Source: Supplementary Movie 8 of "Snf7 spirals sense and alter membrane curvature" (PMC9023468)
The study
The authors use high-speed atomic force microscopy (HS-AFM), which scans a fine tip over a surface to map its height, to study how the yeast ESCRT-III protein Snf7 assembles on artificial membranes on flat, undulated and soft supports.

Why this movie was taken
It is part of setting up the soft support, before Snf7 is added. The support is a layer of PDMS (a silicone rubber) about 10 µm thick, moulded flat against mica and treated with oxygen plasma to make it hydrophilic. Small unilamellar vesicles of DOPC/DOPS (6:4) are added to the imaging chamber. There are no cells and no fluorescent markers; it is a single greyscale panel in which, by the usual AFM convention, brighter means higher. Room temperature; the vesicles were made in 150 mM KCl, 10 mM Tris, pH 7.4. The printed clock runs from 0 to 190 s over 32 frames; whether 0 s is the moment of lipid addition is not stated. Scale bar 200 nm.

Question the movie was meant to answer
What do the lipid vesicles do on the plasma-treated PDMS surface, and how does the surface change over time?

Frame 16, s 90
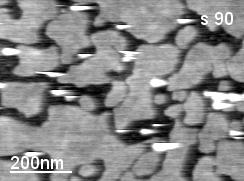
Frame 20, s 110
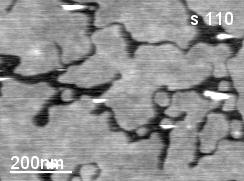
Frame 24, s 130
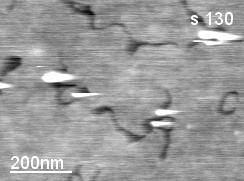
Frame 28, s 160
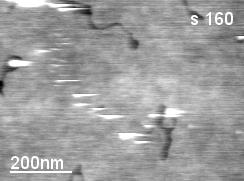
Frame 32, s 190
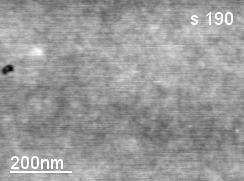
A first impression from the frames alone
Retreating channels end in rounded bulbs wider than the channel behind them. Seen: at three sites the closed end of a bare channel is a rounded pocket broader than the neck joining it. The upper example appears as its seam shortens between 130 and 145 s and stays until 160 s. Inference: edge tension pulls the channel end back, but if lipid is locally conserved the bare area cannot vanish and gathers in the tip, like a retracting two-dimensional liquid ligament. That would mean rim motion is limited by lipid supply as well as by pinning. A support defect at each bulb is an alternative. The notes mention rounding, but not this repeated geometry.

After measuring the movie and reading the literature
Round gap ends are leftover wide spots
As a lipid membrane closes over a soft surface, three of its last bare channels end in round pockets; all three were already wide spots before their side channel closed, and none of them took up the bare area that the channel lost.

The tests against this reading come first. There is only one usable movie: the other bilayer-formation movie shows no clear bulb but differs in support and crowding. No frame exists between 130 and 145 s. Lipid supply and edge tension, the proposed causes, cannot be measured here.

The movie shows lipid patches spreading on soft silicone until only a network of dark bare channels is left. The first reader saw three channel ends swollen into bulbs and proposed that a retreating channel sweeps bare area into its tip because lipid is scarce.

Two of the three named bulbs are clear, and an unlisted one at the left edge makes three. The third named site is a shallow remnant, narrower than the channel behind it. Drift is below one pixel per frame.

All three clear bulbs were wide pockets before their side arm closed. If bare area were gathered, each pocket should grow as its arm vanishes. None of the three took up the arm's area. The lower-left pocket fell from 342 to 260 px as its arm went from 111 to 4; the upper fell from 281 to 110 as its arm went from 153 to 0; the left-edge pocket stayed flat, 274 to 277, as its arm went from 397 to 8. The upper pocket became rounder in place, circularity 0.62 to 1.07.

Several numbers do not fit a simple steady shrinkage. The lower-left pocket rose by about a tenth at 90-95 s. The left-edge pocket rose from 253 to 312 px at 115-125 s, partly because vesicles had hidden it. The upper node grew from 304 to 389 px at 95-100 s, before it was an end. All three then held their area for some frames. A pause caused by pinning or by a local lipid shortage therefore remains open. Vesicle hits do not decide: the left-edge pocket shrank when one landed on it, the lower-left vanished with none, and the upper seam outlived a frame covered with streaks.

The bare support shows no pit at three testable sites; a chemical defect cannot be excluded. Tip width exaggerates how thin the upper neck looks.

The paper prints two of the bulbs in Fig. 6b without comment, and neither its passages on this experiment nor its supplement discuss gap shape. A study of patches on plasma-treated silicone already names the likely driver, shortening of costly membrane edge. I judge the bulbs inherited nodes, about 75% likely, and of low interest.

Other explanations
(1) Bare area conserved and gathered in the tip, lipid-limited: about 10%. For: round ends; left-edge pocket flat for about 35 s of clock and +59 px at 115-125 s, then 277 to 181 px when a vesicle sits on it at 160 s and 100 px at 185 s with no vesicle over it. Against: 0 of 3 gain the arm's area, 2 of 3 lose area with it; the lower-left pocket vanishes by 125 s with no saturated pixel in its box at any time from 90 s, though lipid could flow in through the connected bilayer; the upper seam has 131 saturated pixels at 155 s yet persists at 160 s.
(2) Pit in the support: about 5%. Against random bare sites in frames 1-3 the lower-left ranks at the 60-79th, upper 29-49th, third site 76-98th height percentile: no pit at 3 of 3 testable sites. Left edge not testable (covered or too close to the edge). Chemical defects are not excluded.
(3) Tip and contrast effects as main cause: about 10%. They must exaggerate the upper ratio, whose neck is unresolved; they do not explain a 48-52 nm pocket with a 19 nm neck at near-full depth.

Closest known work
PMC9097520 (opened, passages) is the nearest: patches on glass and plasma-treated PDMS; it says adjacent patches should merge to shorten costly edge, and that polymer patches keep a gap of about 100 nm. Same: hydrophilic PDMS, edge energy. Differs: giant vesicles, no time-resolved channel ends. Left as new: only the nanometre-scale time course of 3 pockets. PMC9023468 (opened): same field, shape not discussed. PMC5102442, PMC3588056, PMC5449048: listings only, not opened. Searches on edge-catalysed bilayer formation and imaging of patch merging returned no direct match; that is a limit of the search, not proof of absence.

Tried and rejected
Automatic skeleton-end census, too dependent on 2-px necks. Vesicle arrival as the trigger for closure: mixed (lower seam closes in a streaked frame and the left-edge pocket shrinks under a vesicle; lower-left closes with none; upper seam survives streaks). Pits under bulbs: none at 3 testable sites. A single global pause at 145-155 s: the ring gap falls 373 to 50 px between 150 and 155 s while the upper node holds.

